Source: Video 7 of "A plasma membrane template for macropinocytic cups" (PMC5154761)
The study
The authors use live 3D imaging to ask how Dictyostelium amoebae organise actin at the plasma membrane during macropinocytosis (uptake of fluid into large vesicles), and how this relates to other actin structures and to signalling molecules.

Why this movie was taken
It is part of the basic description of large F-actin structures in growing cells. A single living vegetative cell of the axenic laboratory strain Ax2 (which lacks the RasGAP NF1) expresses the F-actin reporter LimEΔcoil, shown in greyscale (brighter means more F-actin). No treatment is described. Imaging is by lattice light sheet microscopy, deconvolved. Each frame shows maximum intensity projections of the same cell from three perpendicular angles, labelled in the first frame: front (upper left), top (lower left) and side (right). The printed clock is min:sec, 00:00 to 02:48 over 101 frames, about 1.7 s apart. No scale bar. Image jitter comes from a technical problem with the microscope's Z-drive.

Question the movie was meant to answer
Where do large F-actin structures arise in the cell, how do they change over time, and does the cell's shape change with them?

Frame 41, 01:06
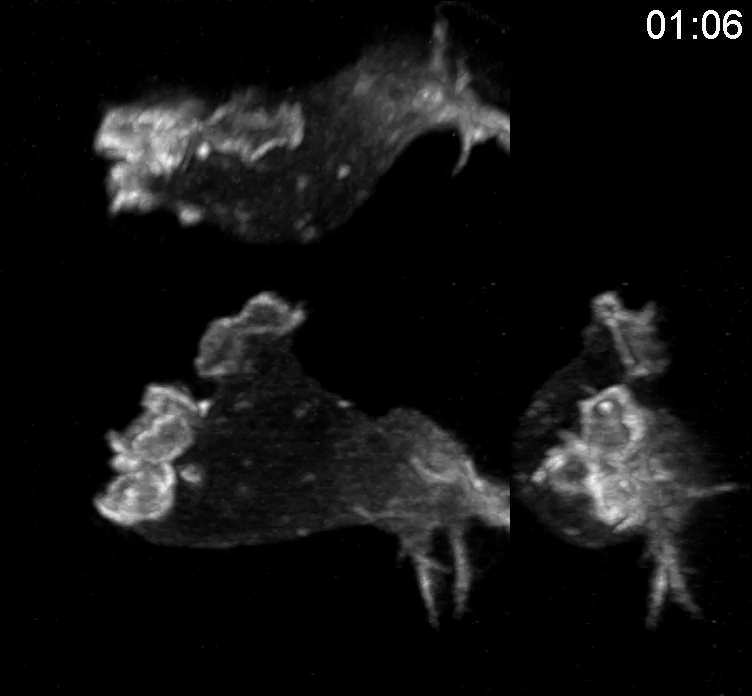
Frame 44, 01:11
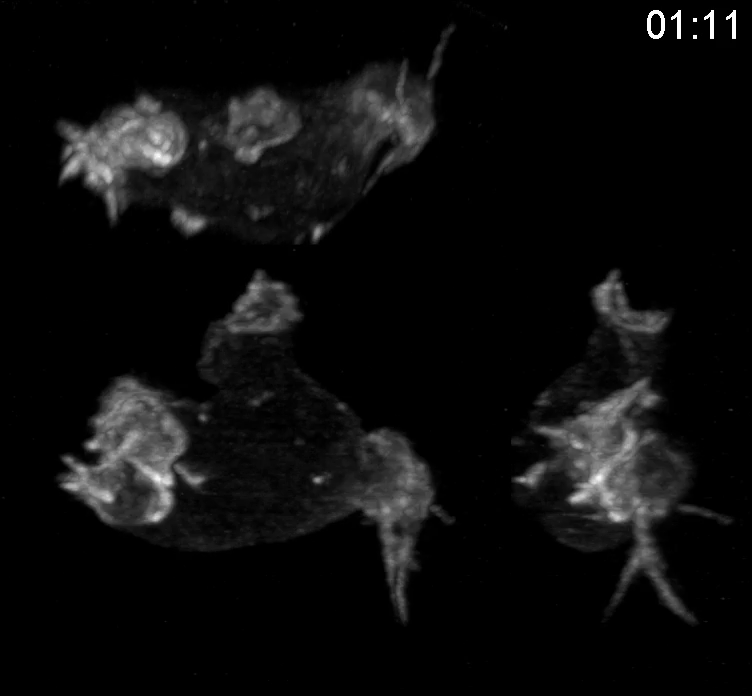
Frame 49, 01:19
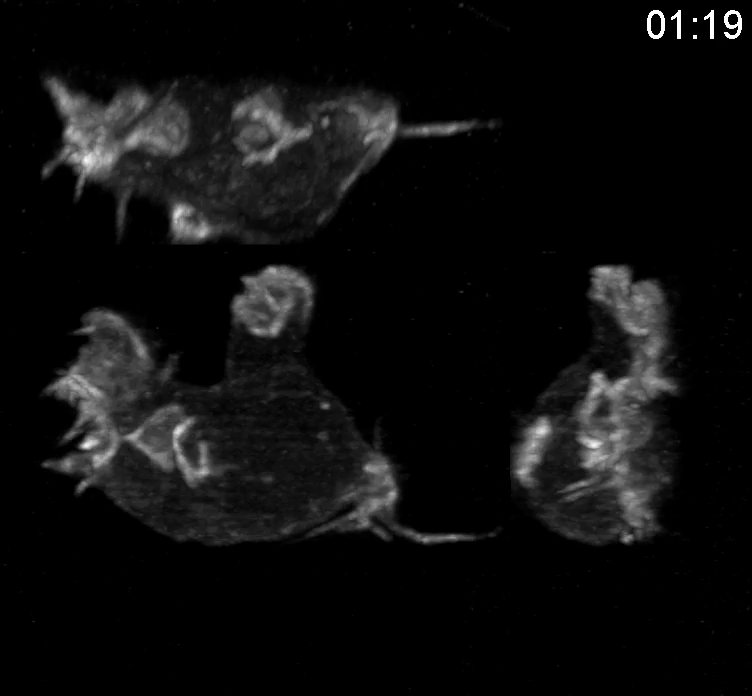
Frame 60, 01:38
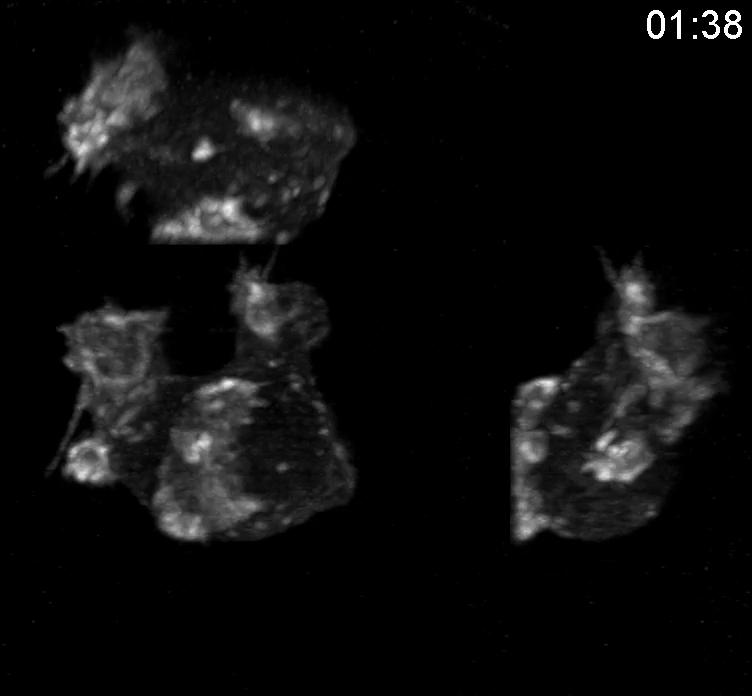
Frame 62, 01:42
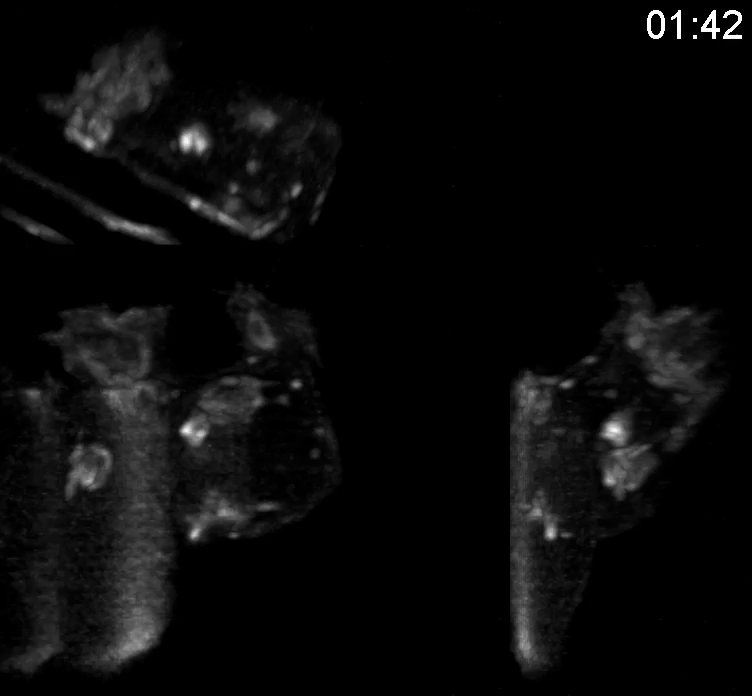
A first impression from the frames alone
A small actin tuft becomes a hollow ring, then breaks into spreading patches and a filled basal disc. Seen: a compact F-actin tuft on the underside at about 01:06 lengthens into a C-shaped or elongated ring by 01:19. Patches spread to either side of it (01:30-01:38), and a filled, sharp-edged disc is present by 01:48. The underside still looks rounded in the front view when the tuft appears, and flattens as the actin spreads. Established: basal actin waves and macropinocytic cups share signalling components, and planar waves have been treated as frustrated cups. Inference: this may be one continuous conversion from a cup-like ring to a planar sheet, perhaps triggered or redirected when the site meets the glass. The start of a basal sheet from a single hollow seed, with actin apparently preceding flattening, is rarely seen in three dimensions.

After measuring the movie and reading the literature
A ring of actin seeds a basal sheet
In one amoeba, a small actin tuft under the main ruffle became a hollow ring near the glass, flat patches grew beside it and a disc then covered the cell's base, an event the source paper already reports as a feeding ruffle touching the surface and starting a basal wave.

Untested first: this movie carries one actin marker, so contact with the glass, membrane shape, PIP3 and sealing of a cup cannot be checked, and everything below rests on one event in one cell.

Growing Dictyostelium cells drink by raising cups of actin, and laboratory strains also make flat actin waves where they sit on glass. The candidate is a cup-like ring turning into such a wave.

The sequence is real. The three projections are registered to the pixel, so heights can be bounded. A small tuft appears at frame 40 close to where the lower end of the big ruffle had been, 32 pixels above the bottom of the volume, and descends to 18 by frame 47. It reaches the bottom at frame 48. In frames 50-59, 96-99% of bright pixels there must lie near the base, so the C and then ring are not projections of the overlying cup. Patches grow at the ring's edge from about frame 52, and basal actin expands, unevenly, from about 3,000 to 49,000 pixels.

One part of the first reading needs correcting. The ring does not simply break up: it is still recognisable between two patches in frames 56-59, though only frame 56 passes the hole test. Measurements also limit the opposite claim. The ring remains connected to a patch, its hole does not shrink steadily, and it is higher than the southern patch but not the northern one. Growth from the ring's edge is my preferred reading at about even odds. Puncta above the ring at frame 60 are probably separate from it, and frames soon after are corrupted.

The tuft precedes the flat base beneath it by about 14 seconds, but faint signal nearby was already at the bottom in frames 43-44. Whether actin or contact came first is therefore undecided. The split from the ruffle is also inferred, since frames 38-39 show no low spot.

The paper makes the main point with this very cell. The video title says the wave splits from a nascent macropinosome; the text says it starts when the ruffle contacts the substratum and then flattens the cell. Figure 1H arrows the tuft and shows the C-shape, patches and disc. A later paper regards basal waves as frustrated macropinosomes. None of three other single-cell lattice movies, on sampled frames, repeats the conversion.

What is left is a small detail: a ring still visible while patches spread beside it.

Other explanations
1) The ring opens wholly into the sheet (first reader), about 30%. For: one component in 52-55, and still connected to a patch in 56-58. Against: the loop remains visible between patches to about frame 59. 
2) The ring is a small cup that seals while its edge or residual domain starts the wave, about 15%. For: the enclosed hole is lost after frame 56 and bright puncta appear above at h~95 in frame 60 and remain to 64. Against: hole area shows no steady shrinkage in 52-56; ring at h 12-30 in frame 59, with low signal remaining in frame 60; side-view holes shallow. 
3) Unrelated patch from below the volume, about 5%. Against: patches first appear attached to the ring. 
4) Projection or Z-drive artefact, about 3% for the main sequence. Against: height bounds in clean frames. 
5) Actin precedes contact: cannot be decided. For: the tuft is seen about 14 s before signal under it reaches the bottom (frame 40, 01:04, to frame 48, 01:18). Against: faint signal nearby was already at the bottom in frames 43-44.

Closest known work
Nearest: PMC5154761 (source, opened): same cell, same event, same main conclusion; differs only in not describing the ring stage. PMC7614961 (opened by keyword): basal PIP3 domains regarded as frustrated macropinosomes, and basal closure leaves a large domain in the membrane; the passages read do not show a wave born beside a ring on glass. PMC2851664 (opened by keyword): basal actin waves around PIP3-rich membrane, likened to phagocytic cups; the passages read do not show birth from a ruffle in 3D. PMC7616836 (opened by keyword): stalled-wave model of cups; no match for basal or substrat. PMC8560551 (not opened; title and abstract opening only): simulated cups from signalling patches. Left as new: only the detail that a ring is still recognisable between the early patches, in 1 event.

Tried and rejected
First script failed on an import. Median ring height was mixed with the overlying cup before frame 50, so must-be-low and must-be-high shares were used. 'Ring narrows steadily' was dropped: hole areas 220, 284, 151, 197, 232 px do not decrease. 'Ring is taller than the sheet' was dropped as a general claim: at frame 57 it lies higher than the southern patch (feasible medians 14-30 against 8-18) but not than the northern patch (20-27), and the same holds at 59. 'Ring is a separate object' was dropped: it is not its own component. Ring rising as the puncta at h~95 is not supported: mid-height signal before frame 60 belongs to the left cup (x~80-95) and the puncta appear abruptly. Side-view hollow test: shallow holes only (minimum mostly 76-86) in 51-56, so a closed vesicle is not shown. The basal-strip score across movies was rejected as unselective: up to 0.59 in Video 6, 0.39 in Video 3 and 0.14 in Video 1, against 0.89 here.

